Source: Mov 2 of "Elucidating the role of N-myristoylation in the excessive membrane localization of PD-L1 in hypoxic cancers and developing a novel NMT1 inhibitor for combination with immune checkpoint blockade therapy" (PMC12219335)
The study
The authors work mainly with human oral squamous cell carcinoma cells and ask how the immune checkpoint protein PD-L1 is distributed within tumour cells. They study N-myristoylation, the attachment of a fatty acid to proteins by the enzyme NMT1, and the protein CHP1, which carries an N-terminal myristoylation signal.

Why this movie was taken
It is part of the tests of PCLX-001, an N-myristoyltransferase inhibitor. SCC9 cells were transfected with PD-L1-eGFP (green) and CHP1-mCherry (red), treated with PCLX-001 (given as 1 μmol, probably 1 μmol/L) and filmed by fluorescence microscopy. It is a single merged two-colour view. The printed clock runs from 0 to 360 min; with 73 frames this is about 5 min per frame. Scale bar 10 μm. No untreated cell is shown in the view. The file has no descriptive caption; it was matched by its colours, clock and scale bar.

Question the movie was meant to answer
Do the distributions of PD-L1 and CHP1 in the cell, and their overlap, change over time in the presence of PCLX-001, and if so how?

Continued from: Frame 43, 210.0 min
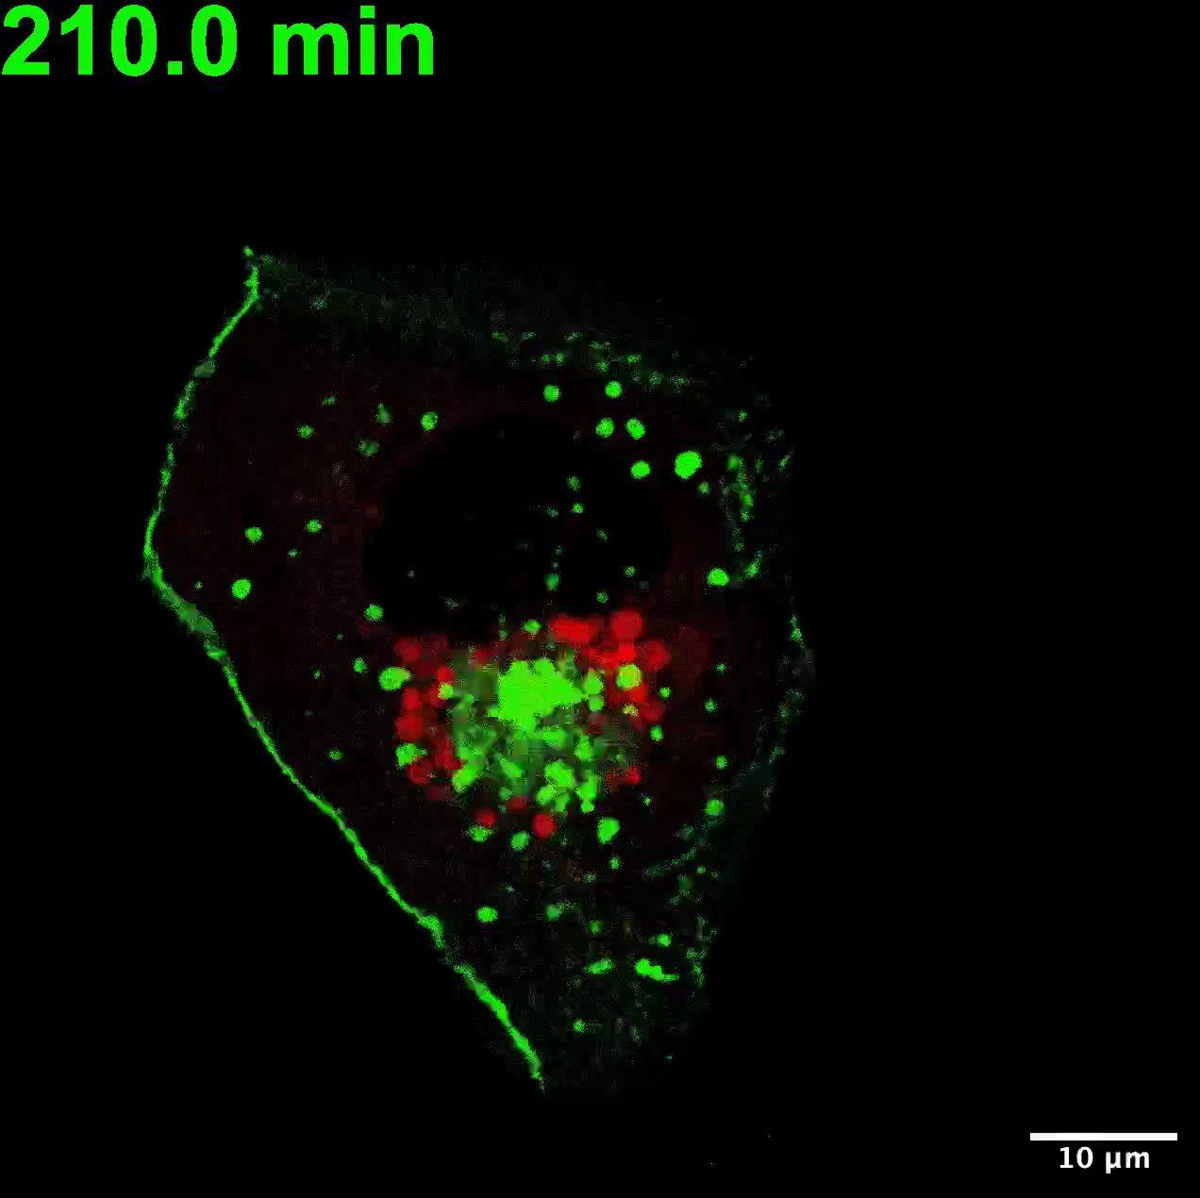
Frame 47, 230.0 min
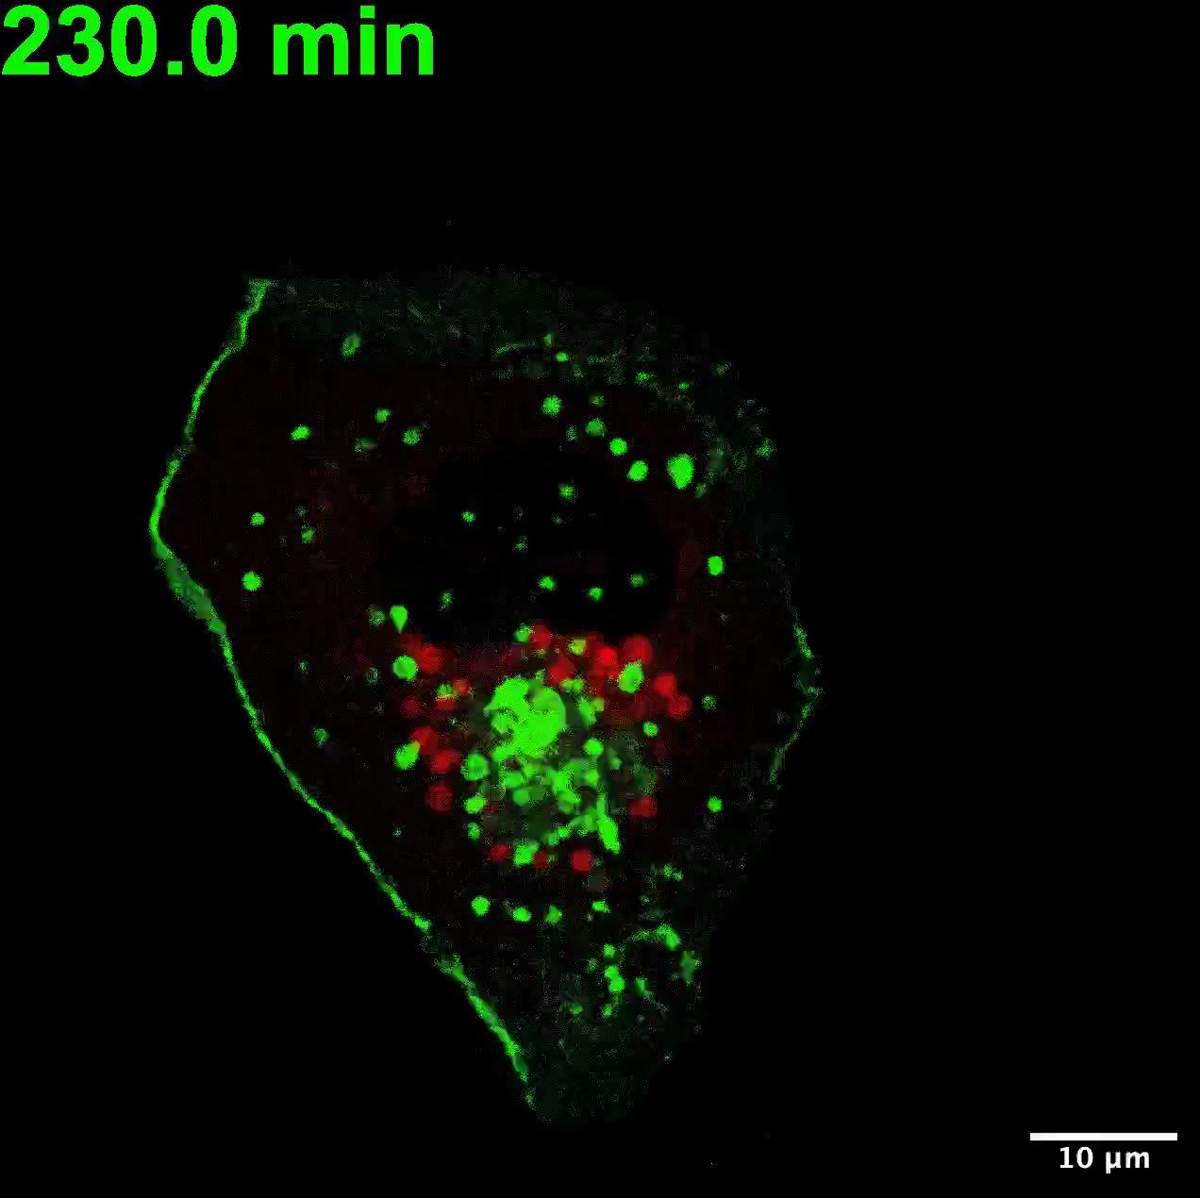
The cell is shifting toward its tapered end, carrying its central endomembranes with it while PD-L1 and CHP1 stay mostly apart. The core and the CHP1 vesicles at its leading side advance by roughly 2 µm, a faint PD-L1-bearing sheet extends at the tapered end, and the far corner draws inward. Peripheral PD-L1 vesicles barely move, again favouring repositioning of the microtubule centre during ordinary motility.

PD-L1 in the core's patch rounds up by 225 min, then shows curved edges and gaps at 230 min, fitting crowded endosomes or Golgi-associated membranes better than complete fusion. As the core advances, it meets a PD-L1 vesicle ahead of it, and an elongated PD-L1 structure appears there, perhaps a tubule or docked vesicles.

The CHP1 collar loosens into more separate bodies. The large mixed vesicle stays among them, but other mixed spots remain small.

Near the far margin, a PD-L1 ring appears by 215 min and persists, possibly an endosome or macropinosome. No change specifically indicates PCLX-001.

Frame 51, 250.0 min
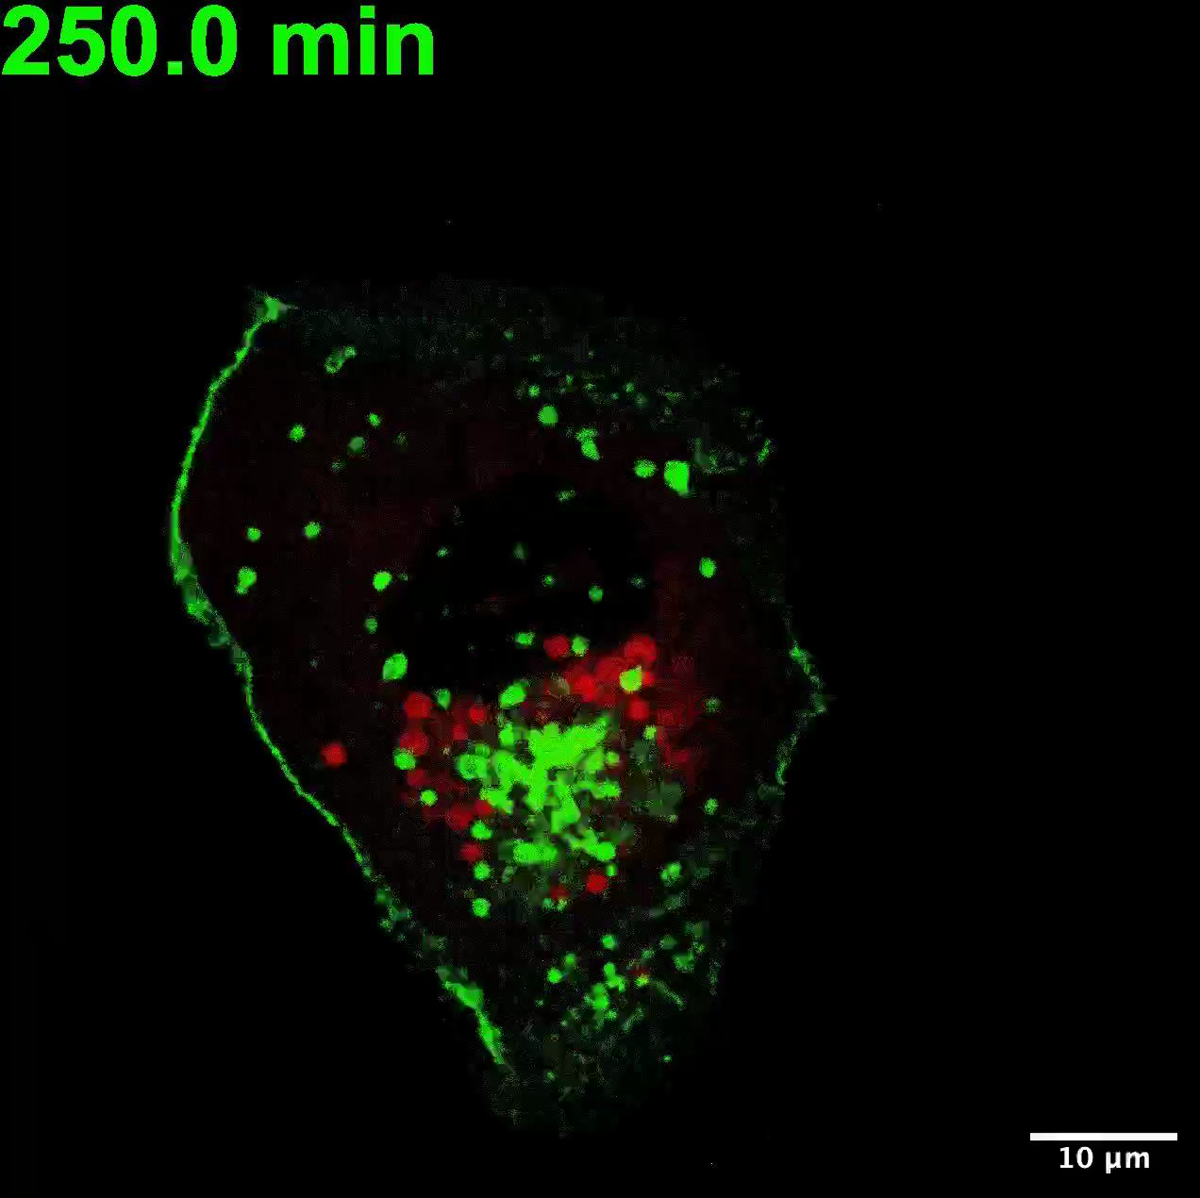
The cell keeps moving its nucleus and central endomembranes toward the tapered end, by about 2 µm, while the far corner and the bend of the long edge draw inward by 1.5-2 µm, fitting ordinary contractile motility. The advancing core also reaches some PD-L1 vesicles that lay ahead of it. Its rounded patch opens by 240 min into separate bodies and rings, then becomes a branched mass, again favouring crowded membranes over complete fusion.

The CHP1 collar sends one body outward: it leaves the flank at 240 min and travels about 5 µm toward the long edge by 250 min. This is far slower than a continuous kinesin run, so it probably pauses or works against dynein. Small CHP1 spots also reappear among PD-L1 carriers near the tapered end.

The large mixed vesicle stays in the collar, but overlap elsewhere remains small. The PD-L1 line breaks up near the tapered end, probably as the edge reshapes or leaves focus. No clear PCLX-001 effect has emerged.

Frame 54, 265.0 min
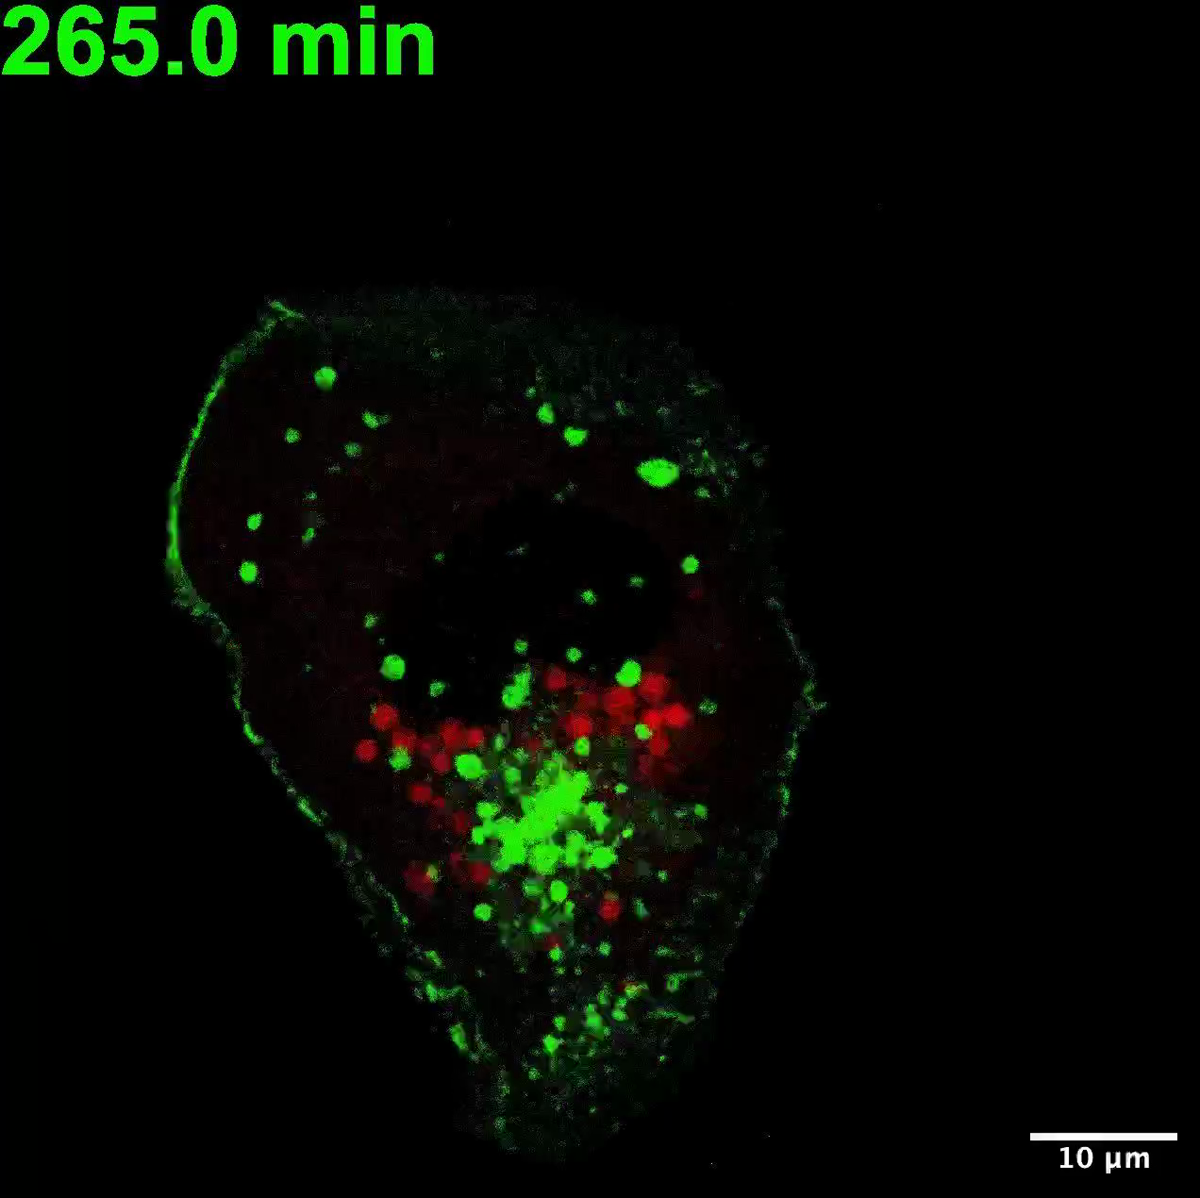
The cell keeps extending toward its tapered end, which advances by about 2 µm and broadens, while the PD-L1 core moves about 1.5 µm the same way and the nucleus slightly over 1 µm. Its branched PD-L1 mass packs together by 255-260 min, then partly frays into smaller bodies, continuing the cycle of crowding and loosening.

CHP1 traffic reverses: the body heading outward at 250 min shifts along the long edge, then appears to return to the collar by 260-265 min, fitting a tug between kinesin and dynein. As CHP1 vesicles on the opposite flank follow the core, the large mixed vesicle stays put and looks almost purely PD-L1. I earlier favoured lasting sharing; superposed or touching CHP1 neighbours now seem likelier. Another small mixed spot persists on a CHP1 body at 260-265 min.

Beyond the nucleus, two PD-L1 vesicles join into one oval body, by docking or fusion, and the PD-L1 ring near the far corner looks filled, perhaps from shrinkage or focus. The long surface line weakens from 260 min and fragments toward the tapered end, while the PD-L1 vesicles stay as bright; PD-L1 still marks the opposite edge. Local thinning, a change in membrane angle or endocytosis could explain this, so a PCLX-001 effect is not established.

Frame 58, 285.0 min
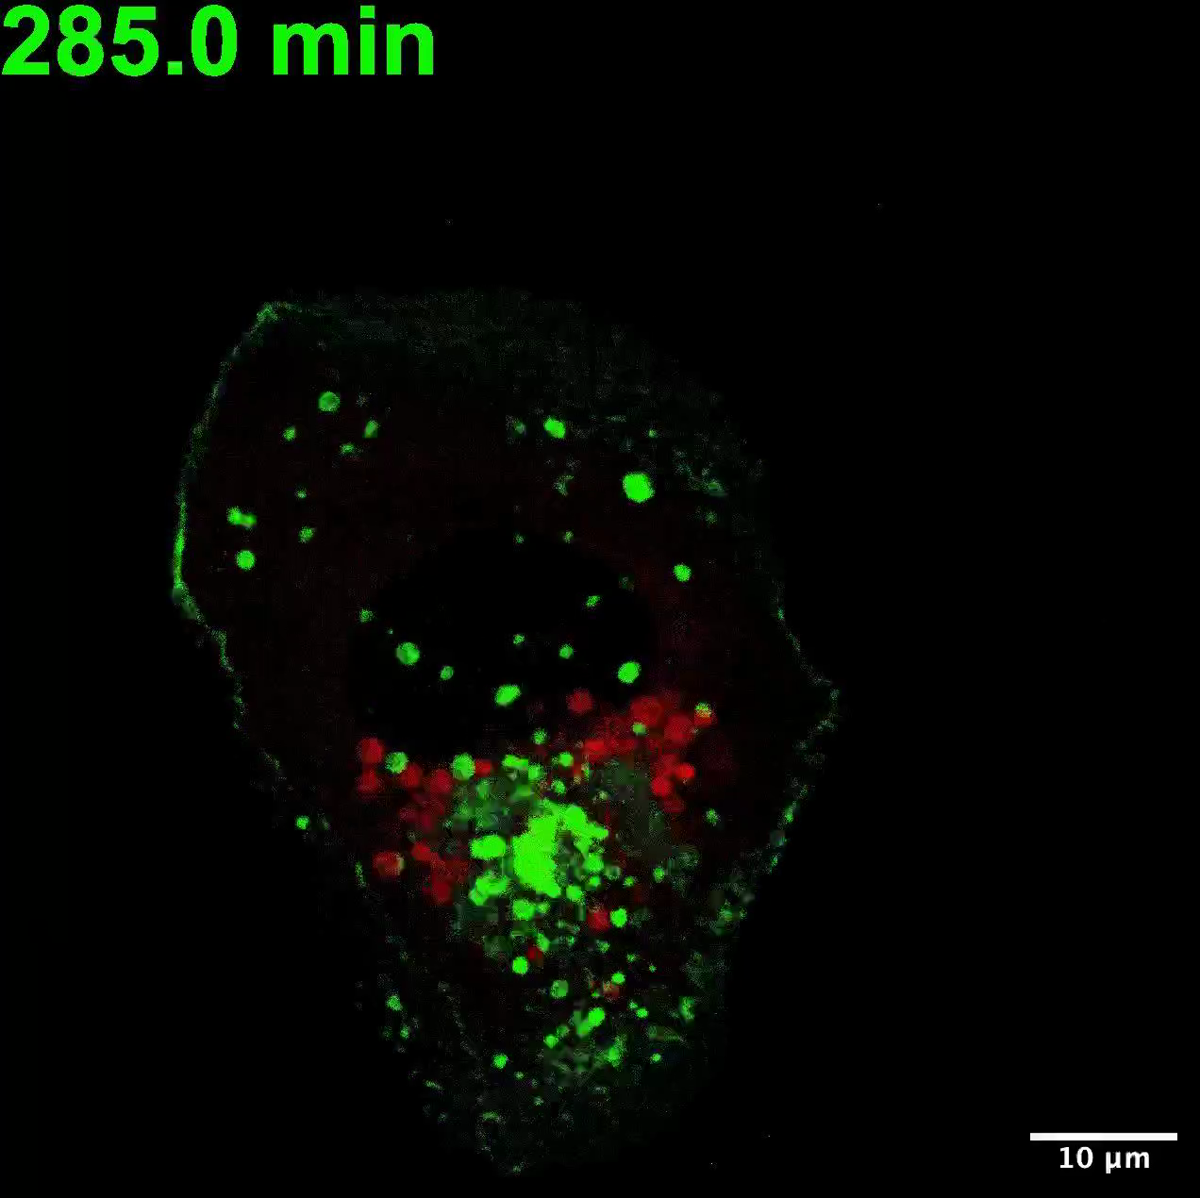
The cell is shifting its nucleus and PD-L1 core about another 2 µm toward the tapered end, while its surface PD-L1 line falls sharply. By 270 min the line along the long edge and its neighbour is less than half as bright as at 265 min, and it stays weak to 285 min. PD-L1 vesicles do not dim with it, so bleaching or illumination cannot be the whole cause; a flatter margin, focus or endocytosis could be, and PCLX-001 cannot be singled out.

The core's branched PD-L1 mass packs together by 275 min, and by 285 min forms a dense patch ringed by separate round vesicles, so crowding and loosening continue. CHP1 vesicles on both flanks broadly follow, but are beginning to spread away from the core.

Beyond the nucleus, the oval PD-L1 body rounds up by 285 min, making true fusion likelier than docking. Nearer the long edge, a PD-L1 vesicle appears at 280 min and touches a neighbour by 285 min.

PD-L1 and CHP1 meet in a few places: the mixed spot on one CHP1 body has lasted since 260 min, a small mixed structure lies among the tapered-end carriers from 275 min, and a CHP1 body now abuts a PD-L1 vesicle on the opposite flank. Partial sharing or docking is possible, but most bodies remain separate.

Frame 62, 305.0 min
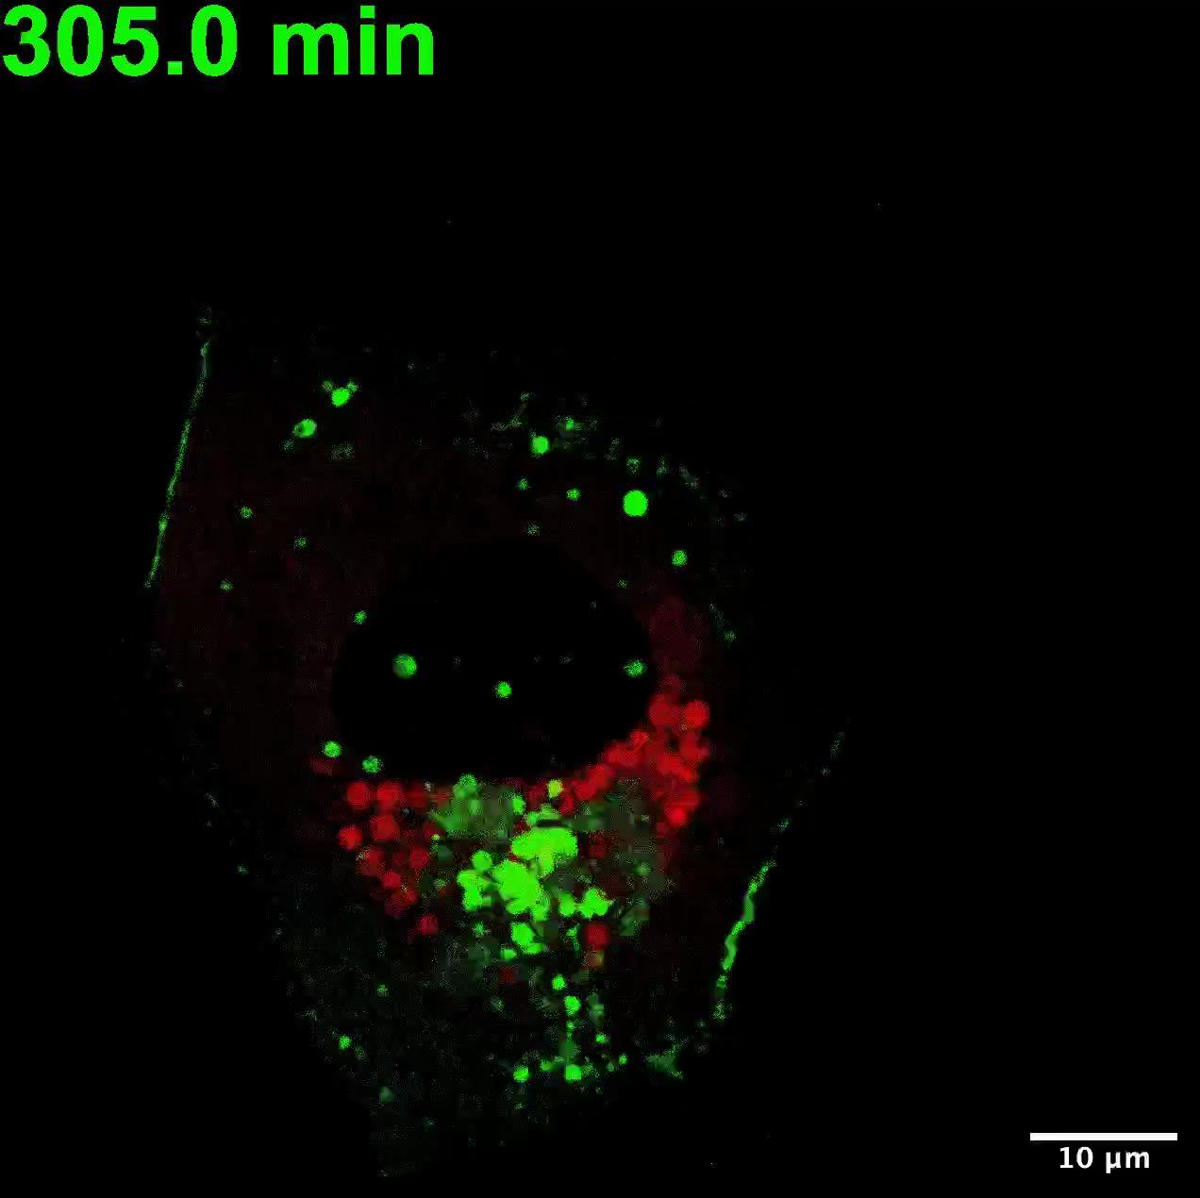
The cell is splitting its CHP1 vesicles into two groups that stand clear of the PD-L1 core. The typical gap from CHP1 to the nearest bright PD-L1 grows from under 2 to about 4 µm, and the groups pack tightest against one side of the nucleus as distinct round bodies. The core and nucleus move another 1-1.5 µm toward the taper, and the nuclear outline widens, so the cell may be flattening or the focal plane may have changed. Either could spread the vesicles apart without new sorting.

The PD-L1 core spreads into a branched mass by 300 min and splits into clumps by 305 min, while the suspected fused body beyond the nucleus stays single and round, favouring true fusion there. The mixed spot on one CHP1 body fades after 290 min, suggesting docking, but the mixed structure toward the tapered end persists beside a CHP1 body.

Along the edge opposite the long edge, PD-L1 goes from dots to a continuous line by 290-295 min, and by 305 min forms a bright strip near the tapered end. On the long edge only a short, straight upper line survives, brightest at 295 min, and its taper half is nearly lost. Membrane standing steeply in the focal plane could brighten a line without new delivery, so shape, not only protein amount, sets this outline. PCLX-001 is one possible cause among several.

